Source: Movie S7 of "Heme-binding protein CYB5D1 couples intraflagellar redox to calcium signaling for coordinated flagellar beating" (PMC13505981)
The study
The authors work with Chlamydomonas reinhardtii, a single-celled alga that swims with two flagella (cis, closer to the eyespot; trans, farther from it). They compare parental, mutant and rescued strains for the axonemal protein CYB5D1, and measure flagellar beating, swimming, redox state and calcium.

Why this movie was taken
It is the example recording for the beat frequency measurement. The strain is HS211, the parental strain of the cyb5d1 mutant, so it serves as the control; no drug treatment is given in the caption. It is a single-panel greyscale high-speed recording with no fluorescent marker mentioned. The label printed below the image gives an EoSens mini1 Mikrotron camera, 500 frames per second (2 ms per frame), 1994 µs (probably the exposure), and a clock running from -2154.1 to -1966.1 ms, so 95 frames cover about 0.19 s. There is no scale bar. Which cell or cells were measured is not stated.

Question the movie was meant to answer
How do the flagella of HS211 cells beat, and at what frequency?

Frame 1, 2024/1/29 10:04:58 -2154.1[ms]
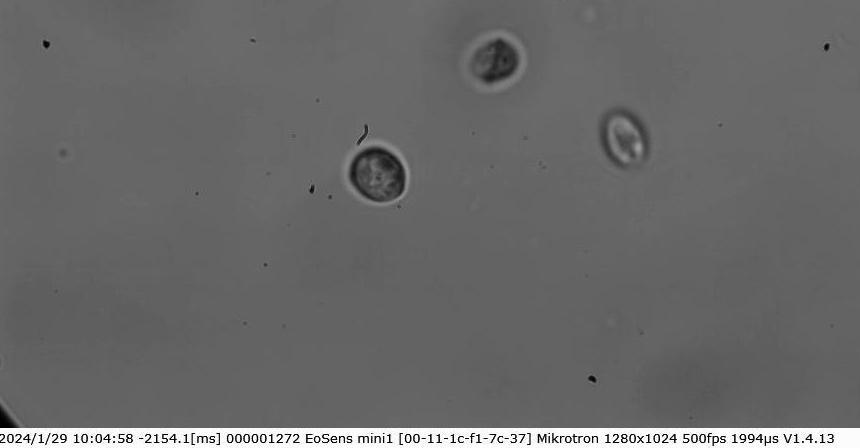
The system is the paired motile flagella of Chlamydomonas and the cell bodies they pull. Each flagellum contains a 9+2 axoneme, in which dynein motors burn ATP to slide neighbouring doublet microtubules. Links between the doublets turn sliding into bending, and radial spokes and the central pair help decide which dyneins act when. From other work, the cis and trans flagella normally make a breaststroke at about 50-60 Hz, and calcium and redox state tune the two differently to steer the cell. CYB5D1 is an axonemal protein, and earlier work places it near the radial spokes. HS211, the parental strain, should therefore set the baseline beat against which its loss is judged. At 2 ms per frame, a typical beat would be sampled about eight to ten times.

Three cells lie well apart in this field, so they are unlikely to be touching or driving one another. They sit at different depths: one is sharp, while the others are defocused, and the oval outline of one probably reflects its orientation. A short, dark curved filament beside the sharp cell could be part of a flagellum or debris; only movement will tell. No complete flagellar pair is resolved, so this single frame cannot show whether any cell is beating or swimming.

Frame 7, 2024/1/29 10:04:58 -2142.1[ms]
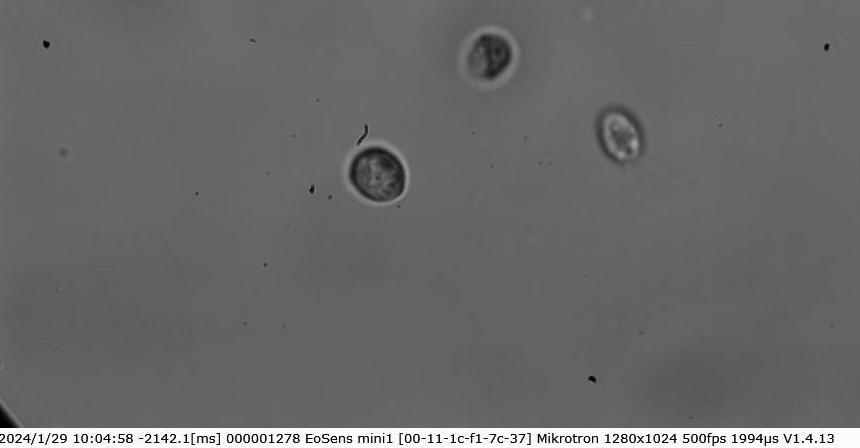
The oval cell is beating its flagella, and its body rocks along its own axis in time with them. It first moves a little toward the end bearing its flagella, which marks its anterior, then slips backward by more than it gained. During the backward slip, two faint, looped flagella appear in front of it, one on each side. This fits the recovery stroke, in which bends travel toward the tips as the flagella are drawn forward; the earlier advance was probably the end of a power stroke. At this scale viscosity outweighs inertia, so the body follows each stroke almost at once. Twelve milliseconds is less than one typical beat, so neither frequency nor net swimming direction can be read yet.

The upper cell shifts and its dark interior turns, probably because unseen flagella are rotating it. The sharp cell stays put, and the filament beside it keeps its shape, so it is not a beating flagellum.

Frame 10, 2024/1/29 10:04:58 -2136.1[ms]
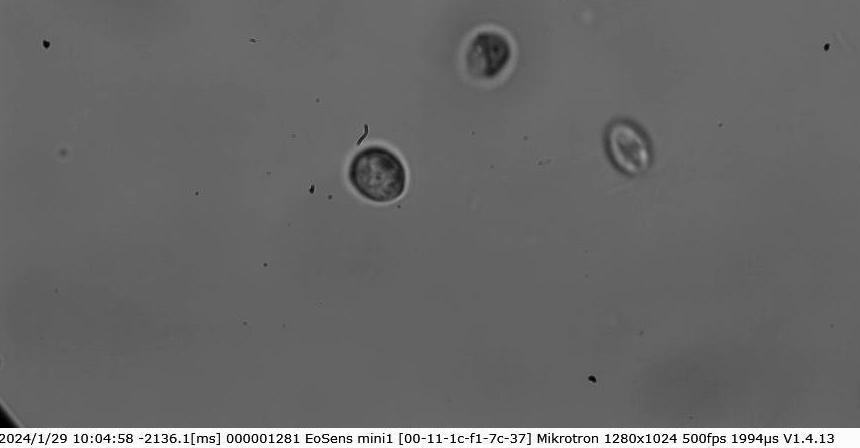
The oval cell has gone from recovery to power stroke, and its flagella now pull it toward its anterior. It barely moves in the first 2 ms, while faint, nearly straight traces extend ahead of it, as expected when both flagella have been drawn forward. It then speeds up and ends about a quarter of a body length ahead, more than reversing its backward slip. The faint traces spread toward its front flanks, which fits the flagella sweeping outward and back, though they are too defocused to follow each waveform or tell cis from trans.

Dyneins on one side of each axoneme probably now dominate, forming the wide bend near the base that sweeps the extended flagellum sideways. That drags more water than the folded recovery shape, so each cycle yields net forward movement. This supports the earlier stroke assignment, but a full beat is still needed for a frequency.

The upper cell shifts only slightly, and the sharp cell stays put.

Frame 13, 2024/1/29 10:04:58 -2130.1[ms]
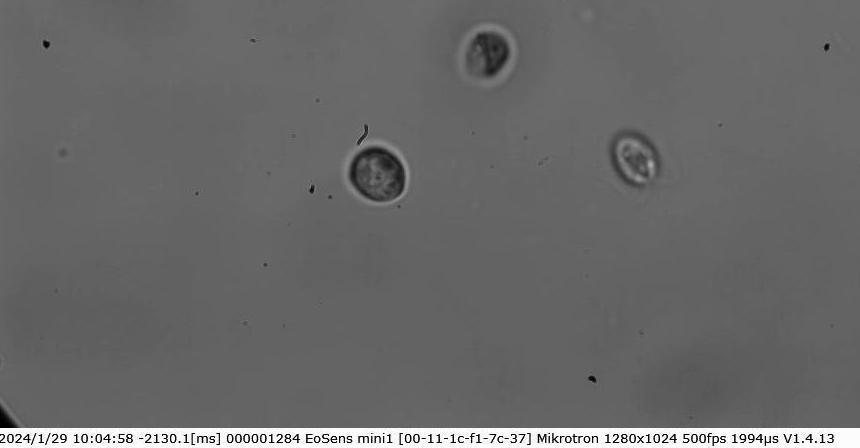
The oval cell completes its power stroke and its forward drive fades. The body is pulled another quarter of a body length toward its anterior, with most of the gain in the first 4 ms and very little in the last 2 ms. Since a cell this small cannot coast, the near-stop means that flagellar thrust itself has dropped. Its long axis also swings by about 7 degrees during this pull, so one flagellum probably pulled a little harder or slightly out of step with the other. Faint traces now lie beside the front of the body, which fits flagella that have swept back, though their shapes are unresolved.

In each axoneme, dynein activity is probably switching between opposite sides, starting the new bend of the recovery stroke. Radial spokes and the central pair are thought to help control that switch.

No backward slip is visible yet. If one follows, this turn and the earlier one would be less than 24 ms apart, giving a provisional beat rate above about 42 Hz.

The upper cell barely shifts, and the sharp cell remains still.

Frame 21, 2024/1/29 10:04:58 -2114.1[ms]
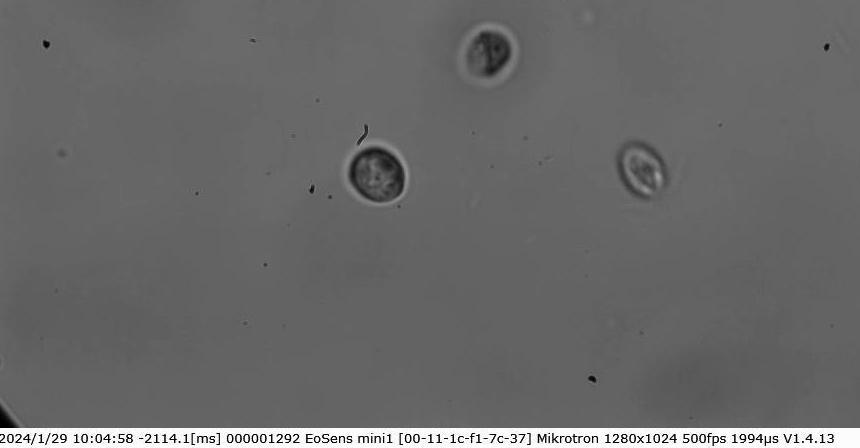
The oval cell completes one full flagellar cycle and is already pulling into the next power stroke. Over about 8 ms it slips backward by roughly a seventh of a body length, while both flagella loop forward in front of it and then lie as nearly straight traces ahead, confirming the recovery stroke predicted earlier. It pauses for about 2 ms, then advances about a third of a body length as the traces spread toward its front flanks, and is still moving.

The two rear turning points are about 20 ms apart, suggesting roughly 50 Hz (about 45-55 Hz given 2 ms sampling), from one cycle only. The forward phase lasted about 12 ms and the slip 8 ms. Forward gain exceeds the slip, leaving a net advance of about a third of a body length per beat. The two loops are at the same stage in each frame, so the flagella are probably beating in step, as a breaststroke requires.

The upper cell turns only slightly, and the sharp cell stays put.

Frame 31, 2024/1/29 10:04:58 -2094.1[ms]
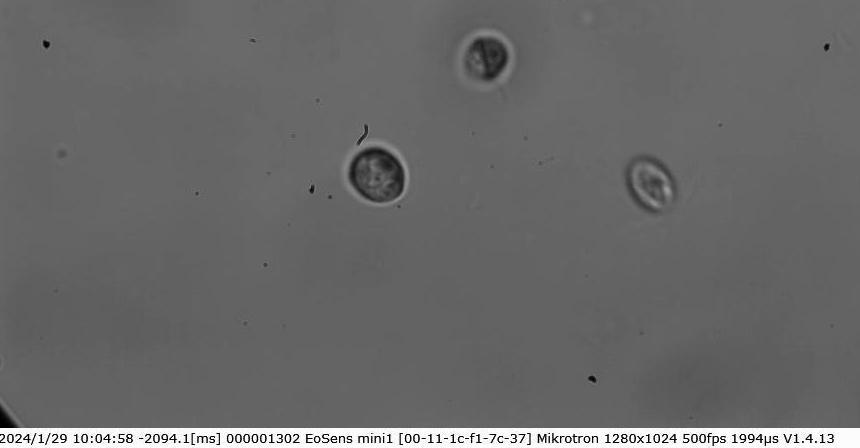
The oval cell repeats its cycle with almost the same timing, so its two flagella are probably beating steadily and in step. It finishes its pull in the first 4 ms, then slips back about 0.15 body lengths over the next 10 ms as the flagella loop forward in front of it, one on each side. They straighten ahead, the slip reverses, and the new power stroke carries the body about 0.3 body lengths forward in 6 ms, with the traces spreading again toward the front flanks.

This rear turning point comes about 21 ms after the last. Two beats in about 41 ms support 48-50 Hz, near the usual range. At a similar stroke phase, the cell is again about 0.3 body lengths farther on, so each beat yields a similar gain. Such regularity suggests that dynein switching is repeating reliably in both axonemes.

The upper cell shifts by nearly a tenth of its diameter and turns, and a faint trace now leaves one side of it, probably one of its flagella. The sharp cell stays still.

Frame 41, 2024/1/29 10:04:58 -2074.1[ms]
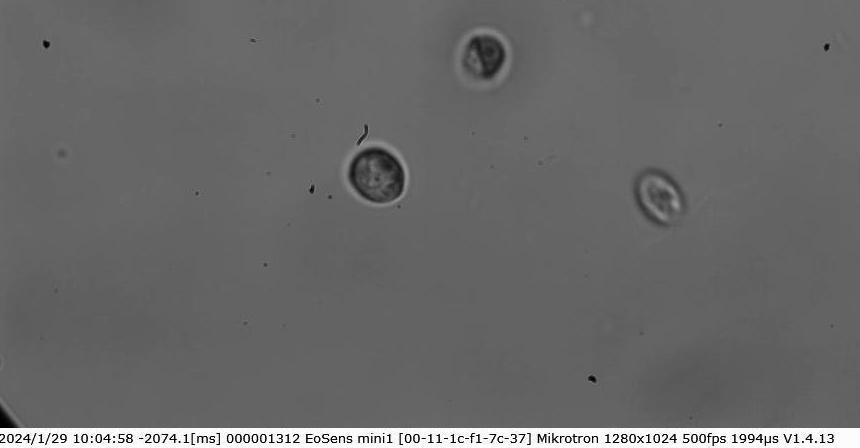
The oval cell makes another breaststroke on almost the same schedule. It finishes its pull in about 4 ms, gaining roughly 0.15-0.2 body lengths, and hardly moves for the next 2 ms as its thrust fades. It then slips back about 0.14 body lengths over roughly 8 ms, with both flagella looped in front of it late in the slip, matched in stage on the two sides as in earlier recovery strokes. It pauses for about 2 ms and then advances about 0.2 body lengths in 4 ms.

This rear turning point comes about 21 ms after the last, so three beats take about 62 ms, or about 48 Hz. The net gain is again about a quarter of a body length. With no obvious turn, the two flagella are probably giving nearly balanced thrust.

The upper cell rotates only slightly and edges away from the side bearing the trace. The trace shortens to a stub against the body and is lost by the end, which fits a flagellum folding or moving out of focus. The sharp cell stays still.

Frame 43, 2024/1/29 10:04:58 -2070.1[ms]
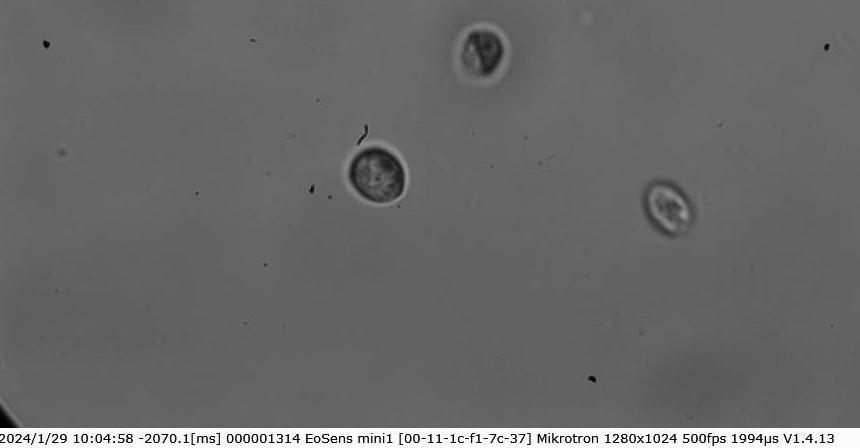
The oval cell is still in its power stroke, but the drive from its flagella is starting to fade. Its body advances about 0.13 body lengths toward its anterior in the first 2 ms and about 0.1 in the next. Because viscous drag stops a cell this small almost at once, this slowing suggests that the flagella are nearing the end of their backward sweep, although they are too faint here to confirm it. The pull has now carried the body about 0.45 body lengths since the last rear turning point, similar to earlier beats. No backward slip has begun, so the interval adds no new beat period and the estimate stays just under 50 Hz.

The upper cell moves about a tenth of a body length, shared evenly between the two steps, with almost no rotation of its dark interior, which is probably mainly chloroplast. It is probably being pushed by its own unseen flagella, but no stroke can be assigned. The sharp cell stays still.

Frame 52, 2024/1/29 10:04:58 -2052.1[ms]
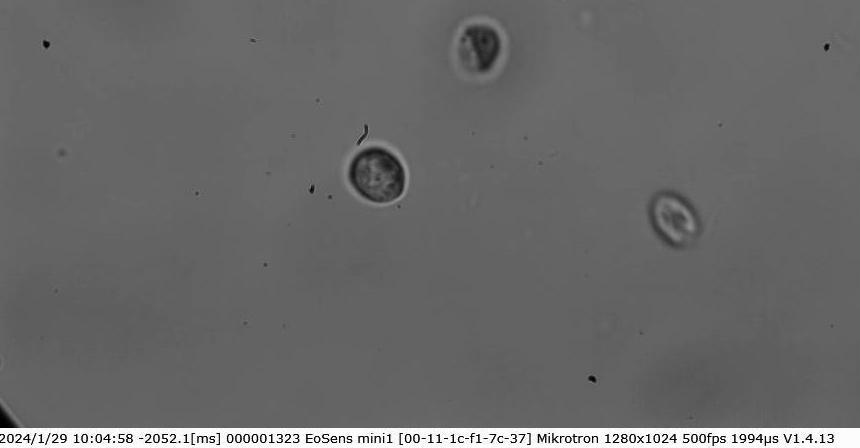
The oval cell turns its flagella through another recovery stroke and re-enters the power stroke, closing its fourth cycle on nearly the same schedule. Its body makes no net gain over the first 4 ms, so the fading drive seen earlier was indeed the end of the pull. It then slips back about 0.12 body lengths while one flagellum loops forward beside its anterior. Unlike in earlier recovery strokes, the flagellum on the other side is no longer visible. It has probably left the focal plane rather than stopped, because the body keeps the same stroke and a straight course. From about 6 ms before this frame it advances roughly 0.3 body lengths and is still moving briskly, so the flagella are probably in mid-sweep.

The rear turning point comes about 20 ms after the last. Four beats in about 83 ms give about 48 Hz. The body axis barely turns, so any imbalance between cis and trans thrust must be small over this beat.

The upper cell shifts about a tenth of a body length and its interior turns only slightly, probably under its own flagella. The sharp cell stays still.

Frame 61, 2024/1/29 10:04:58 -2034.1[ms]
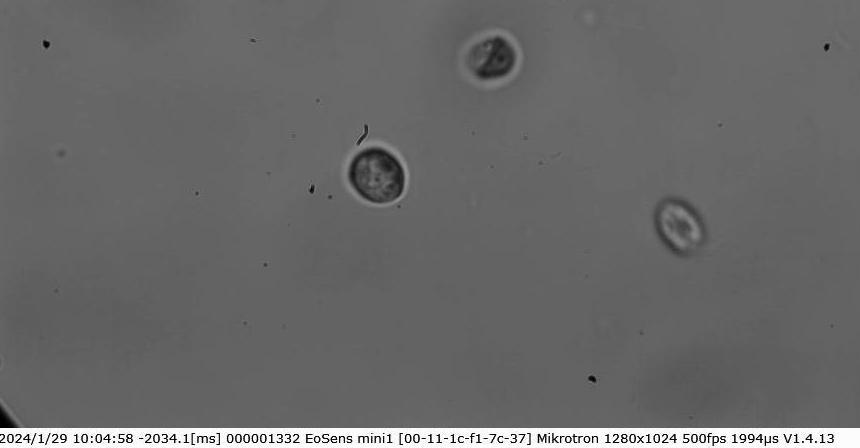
The oval cell's flagella finish one power stroke, recover and start pulling again, making a fifth cycle on nearly the same schedule. The body gains about 0.1 body lengths in the first 2 ms and almost nothing over the next 4 ms. It then slips back roughly 0.13 body lengths in about 8 ms, slowing toward the end, and regains slightly more than that within the last 4 ms. During the slip one flagellum bends beside the front flank and then forms a clear loop ahead of the anterior, as a recovery bend moves toward its tip. Its partner again stays out of sight, so synchrony cannot be checked here.

This rear turning point comes 20-21 ms after the last. Five beats in about 103 ms still give about 48 Hz, so dynein switching is probably keeping a steady rhythm.

The upper cell moves about 0.3 body lengths and turns more strongly than before. Its dark region, probably the cup-shaped chloroplast, swings by about 45 degrees without an obvious backward slip. Unbalanced thrust or rolling could explain this. The sharp cell stays still.

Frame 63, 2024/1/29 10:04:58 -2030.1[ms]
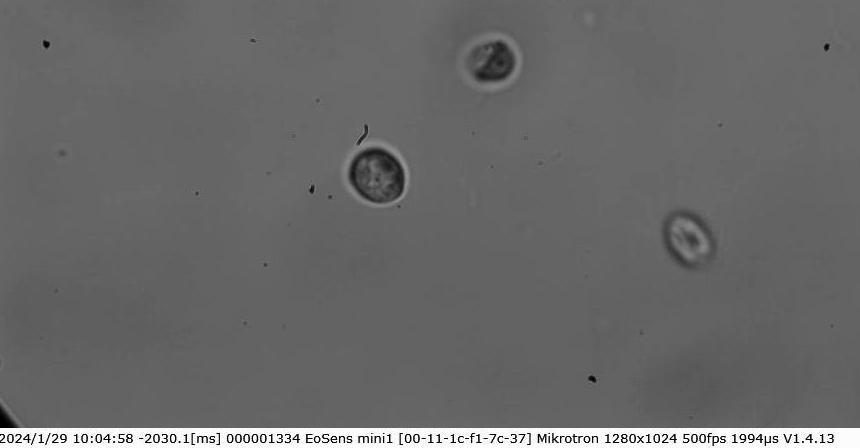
The oval cell's flagella are still in their power stroke, and the body keeps moving toward its anterior. It gains about 0.14 body lengths in the first 2 ms and roughly 0.11 in the next, so the drive may be just starting to ease, although that difference is near the limit of what can be measured. About 8 ms after the last rear turning point, the pull totals roughly 0.4 body lengths, close to the gain at the same stage of an earlier beat. Dyneins in both axonemes are therefore probably delivering a similar stroke each cycle. No backward slip has begun, so the estimate stays near 50 Hz, and the steady body axis again suggests balanced cis and trans thrust.

The upper cell shifts less than a tenth of a body length and its chloroplast-like dark region changes only slightly, so the stronger turning seen before has slowed. A very faint streak near its advancing side could be a flagellum, but it shows no stroke. The sharp cell stays still.

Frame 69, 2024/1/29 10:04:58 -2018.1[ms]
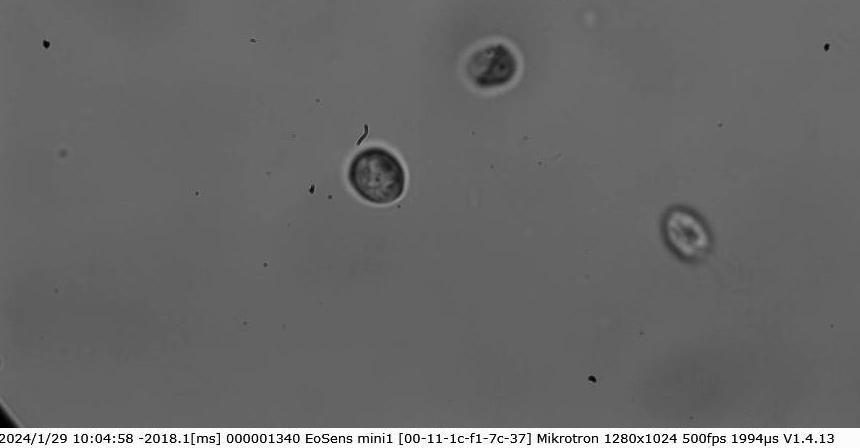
The oval cell's flagella end their power stroke and go into another recovery stroke, so the expected backward slip now follows. The body gains only about 0.07 body lengths in the first 2 ms and almost stops in the next 2 ms. It then slips back about 0.15 body lengths over roughly 8 to 10 ms, fairly steadily. The slip is much slower than the earlier pull, as expected if the flagella are drawn forward folded and drag less water. One flagellum shows this directly: it curves beside the front flank, loops ahead of the anterior and opens out by the end, while its partner is not seen.

The last rear turning point was about 20 ms ago and the body has not yet reversed. This sixth beat will therefore last at least about 20 ms, consistent with the earlier rhythm but not yet timed. The recovery bend has probably run most of the way to the tip.

The upper cell drifts about a tenth of its diameter and its chloroplast-like region turns slightly. One or two short traces project from its advancing side for several milliseconds and then vanish; they are probably its flagella, pointing steeply toward or away from the focal plane, but no stroke can be timed from them. The sharp cell stays still.

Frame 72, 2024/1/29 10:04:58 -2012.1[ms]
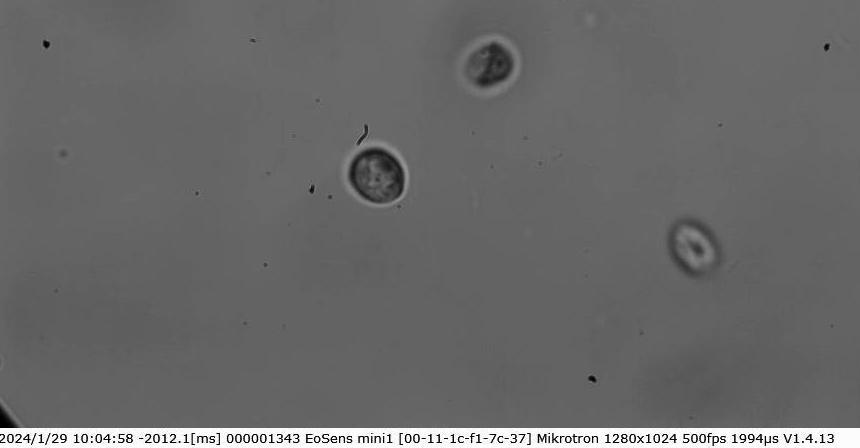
The oval cell's flagella switch from recovery to power stroke, completing the sixth beat. The body first moves forward only about 0.03 body lengths in 2 ms, then about 0.1 and 0.14 in the next two steps, gaining roughly a quarter of a body length. A faint trace ahead of the anterior shifts toward one front flank as the body speeds up, which fits a flagellum starting its outward sweep; its partner is not clearly visible. Because drag balances thrust almost instantly here, the acceleration probably reflects growing flagellar force as dyneins build the bend near each base.

The rear turning point falls at or just before the start of this interval, about 21 ms after the last. Six beats in roughly 124 ms give about 48 Hz. The body axis remains steady, so cis and trans thrust still appear balanced.

The upper cell drifts and turns back by about 12 degrees, with no assignable stroke. The sharp cell stays still.

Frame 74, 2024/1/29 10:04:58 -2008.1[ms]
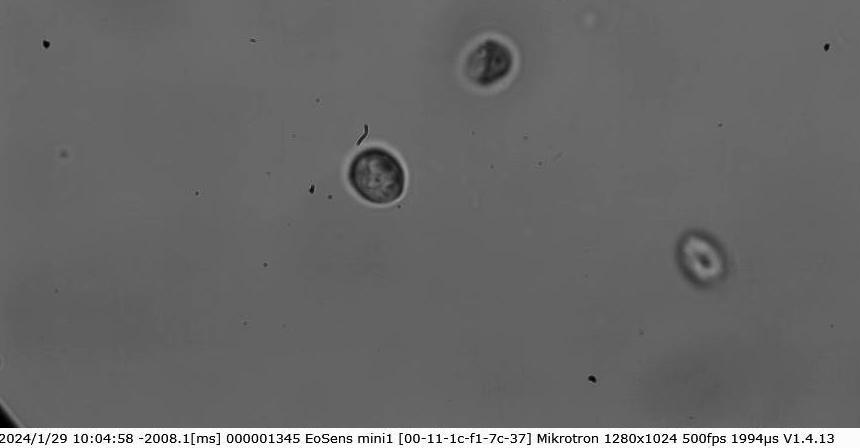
The oval cell's flagella are still in their seventh observed power stroke, now probably past peak force. The body moves about 0.13 body lengths toward its anterior in the first 2 ms and about 0.1 in the next, a slowing close to the measurement limit. The pull now totals nearly half a body length about 10 ms after the last rear turning point, in line with earlier beats. The faint trace at the front flank is lost as the body advances, which fits a flagellum sweeping back beside it, but its shape is not resolved. No backward slip has begun, so there is no new beat period and the estimate stays near 50 Hz. The body axis holds steady.

The upper cell shifts by less than a tenth of its diameter, and its chloroplast-like region swings by perhaps 10 degrees, so it is still being turned slowly, probably by its own unseen flagella. The sharp cell stays still.

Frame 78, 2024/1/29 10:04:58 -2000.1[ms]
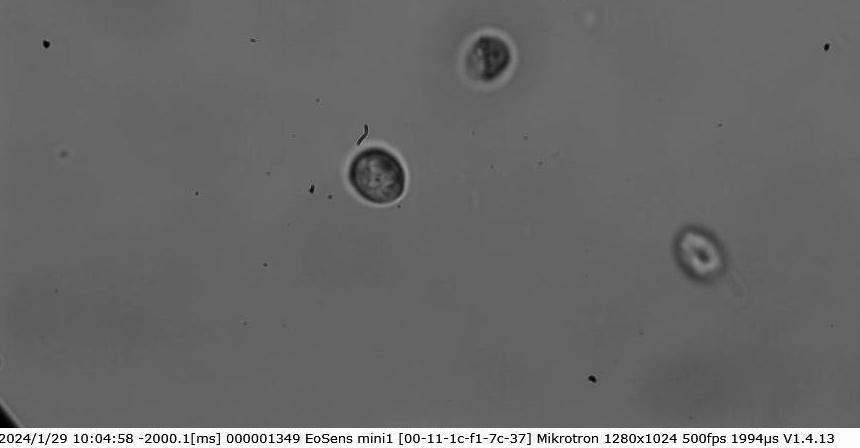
The oval cell's flagella finish their power stroke and enter another recovery stroke. The body gains at most about 0.02 body lengths in the first 2 ms, so thrust has nearly gone, then slips back by roughly 0.1, more slowly at first. One flagellum becomes visible as a faint trace close to the front flank and then as a narrow loop reaching farther ahead. This fits a bend travelling toward its tip as dynein activity shifts along the axoneme. The loop is narrower and closer to the body's midline than in earlier beats, as expected if the cell is rolling about its long axis and turning the plane of the beat edge-on. That would also explain why its partner is not resolved, so synchrony cannot be checked in this beat.

The forward turning point comes about 21 ms after the previous one, a separate reading that agrees with about 48 Hz. The body has not yet reversed about 18 ms after the last rear turning point, so the seventh beat is still open.

The upper cell drifts about a tenth of its diameter and its chloroplast-like region turns by perhaps 15 degrees, probably under its own flagella. The sharp cell stays still.

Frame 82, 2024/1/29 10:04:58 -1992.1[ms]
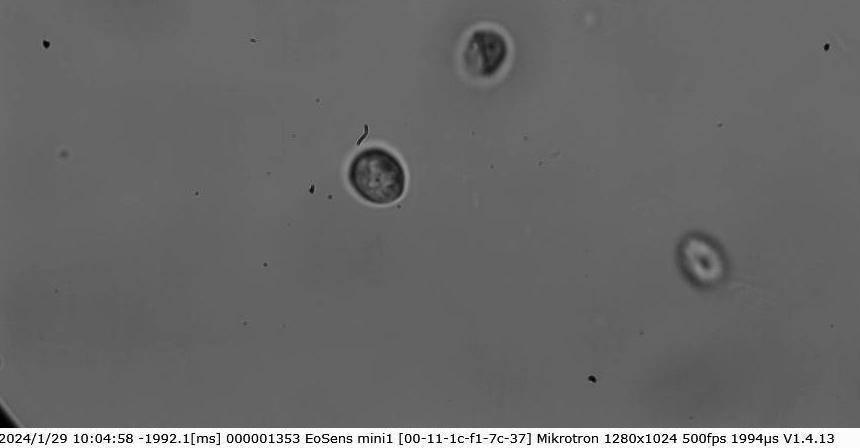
The oval cell's flagella complete their recovery stroke and begin the eighth observed power stroke, closing the seventh beat. The body slips back about 0.06 body lengths and then only about 0.01, as the looped flagellum straightens into a long, faint trace ahead of the anterior. That fits the recovery bend running out toward the tip. Over the last 4 ms the body advances about 0.06 and then 0.12 body lengths, while the trace swings toward one front flank. Dyneins are probably building the new basal bend and raising thrust; the second flagellum is not clearly resolved.

The rear turning point comes about 21 ms after the last. Seven beats in roughly 145 ms give about 48 Hz, with no sign of slowing or skipped beats. The body axis stays steady.

The upper cell moves about a tenth of its diameter and its chloroplast-like region turns by perhaps 10 degrees, continuing in the same direction. The sharp cell stays still.

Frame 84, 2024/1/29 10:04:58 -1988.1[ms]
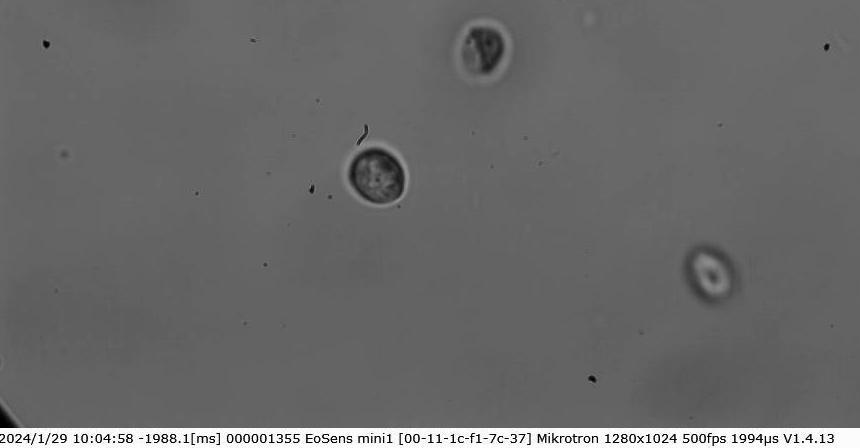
The oval cell's flagella are in mid power stroke, near the peak of their pull. The body moves about 0.14 body lengths toward its anterior in the first 2 ms and about 0.12 in the next, a difference too small to show that force is already falling. The trace beside one front flank fades as the body advances, which fits a flagellum sweeping back out of view, but its shape is not resolved. Since the last rear turning point, about 8 ms ago, the pull totals roughly 0.4 to 0.45 body lengths, much as at the same stage of earlier beats. Dyneins are thus probably delivering a reproducible stroke, and the steady axis still suggests balanced cis and trans thrust. With no new turn, the estimate stays near 48 Hz.

The upper cell moves less than a tenth of its diameter, at about the same pace as before, and its chloroplast-like region hardly turns. Its unseen flagella are probably still pushing it, but no stroke can be assigned. The sharp cell stays still.

